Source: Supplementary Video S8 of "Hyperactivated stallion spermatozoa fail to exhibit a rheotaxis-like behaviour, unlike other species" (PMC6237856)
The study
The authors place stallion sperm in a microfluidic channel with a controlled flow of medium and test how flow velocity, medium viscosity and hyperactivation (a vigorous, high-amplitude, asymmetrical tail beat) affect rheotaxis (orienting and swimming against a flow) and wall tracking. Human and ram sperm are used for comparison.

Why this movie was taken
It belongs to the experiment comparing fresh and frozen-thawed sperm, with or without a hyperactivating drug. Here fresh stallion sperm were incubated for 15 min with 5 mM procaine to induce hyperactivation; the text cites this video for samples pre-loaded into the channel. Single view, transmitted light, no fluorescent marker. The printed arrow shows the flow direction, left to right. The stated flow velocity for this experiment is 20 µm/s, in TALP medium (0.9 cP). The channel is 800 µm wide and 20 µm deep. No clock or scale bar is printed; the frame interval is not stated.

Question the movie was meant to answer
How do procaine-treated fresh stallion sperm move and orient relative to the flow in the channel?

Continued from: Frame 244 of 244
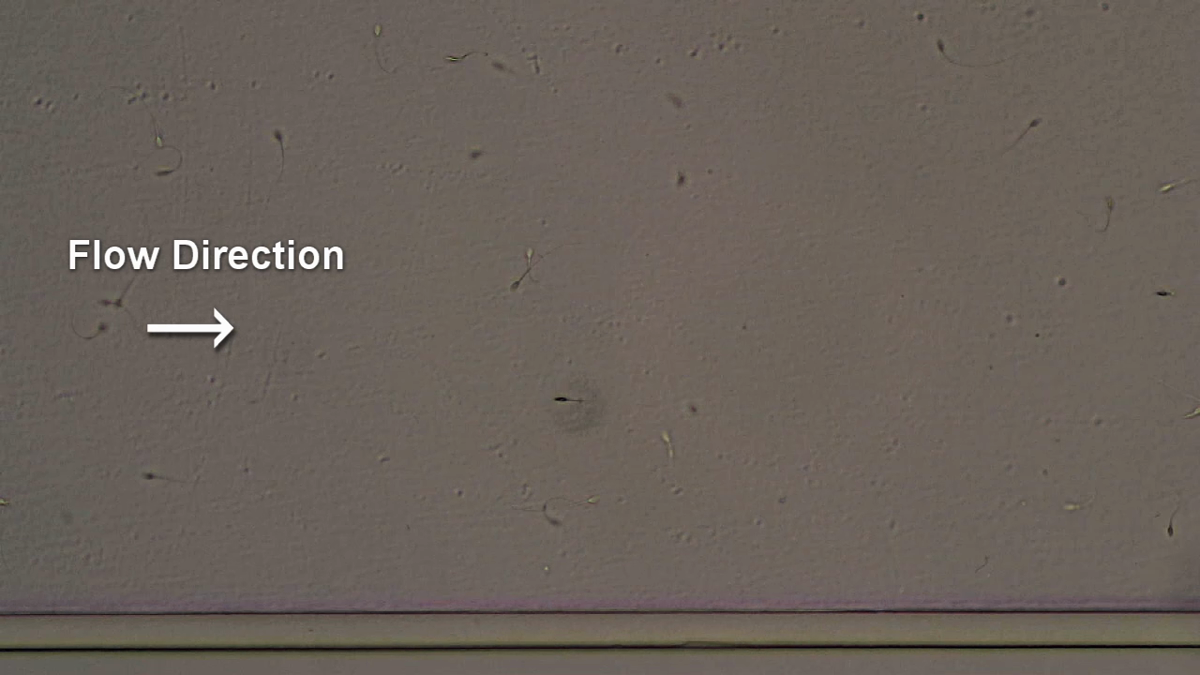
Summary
The movie shows sperm whose net travel depends on flagellar thrust, the bend in the beat and the local flow. A symmetrical beat would drive a cell along a nearly straight path; a strongly asymmetrical one turns it. The frame interval is unstated, so times are frame numbers.

In frames 1–4, headings were mixed, and one cell below the arrow advanced upstream in frame 3, then swung crosswise and lost ground faster than the flow could carry it. Cells that kept their pose drifted downstream from the start. From frames 1–244, one upstream-facing cell was carried about thirty head lengths, at least as far as passive specks, without changing pose. Blurred cells covered about a third of that, probably in slower fluid near a surface. The flow was not steady: passive drift fell by about 40% after roughly frame 50 and only partly recovered.

Active flagella mainly turned their cells. One in the lower middle swam lap after lap around a fixed centre. One near the lower middle gained three to four head lengths upstream in frames 15–39, then was carried back. One near the downstream edge held its place along the flow from about frame 46 onward while moving away from the side wall. Several beating cells drifted attached to passive partners. No sustained upstream group formed.

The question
Procaine-treated sperm showed no shared orientation against the flow. Active cells turned sharply, circled, held station or gained ground briefly, while the flow carried the others downstream. Frames 87, 169 and 244 show mixed headings and no file along the visible side wall. I saw no sustained rheotaxis or wall tracking. None of 27 long automated tracks in this movie moved upstream, although rapidly turning cells are often lost by such tracking. In the paper's movie of untreated fresh sperm in flow (Video S7), 23 of 28 such tracks went upstream.

That contrast supports hyperactivated, asymmetrical beating disrupting rheotaxis. It compares single movies, whose frame intervals and actual flow may differ. Many cells here show no visible beat and some are joined, so lost motility and clumping could contribute. Only one side wall is visible, and the beat itself is poorly resolved.

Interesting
1. An apparently immotile sperm faced upstream throughout (frames 1–244). Shear can hold a slender body nearly along the flow, so heading alone could overcount rheotaxis. I am confident of the drift, less so of the mechanism. Killed sperm at the same flow would give the passive baseline.

2. Two cells resisted the flow in different ways. The lower-middle cell made close to twenty laps in one direction, one every 12–14 frames, with a radius of about two head lengths and a centre that moved by less than half a head length. A free circling cell should be carried along with its circle, so part of it is almost certainly anchored. The cell near the downstream edge shifted some fifteen head lengths across the channel without being swept away, so it had no fixed point and its thrust must have offset the flow; its identity is probable through one crossing with another cell. Stopping the flow, high-speed imaging and a non-stick coating would test both readings.

3. Beating sperm repeatedly travelled with passive partners: beside the label, nearer the side wall from about frame 87, and at upper left from about frame 150. At the upstream edge two heads met and a beating third moved with them, while at upper right a cluster lost one member between frames 185 and 209. Agglutination could add drag and torque and hinder alignment. Shared drift is clear, adhesion probable. Counting clusters with and without procaine, and imaging contacts at higher magnification, would test this.

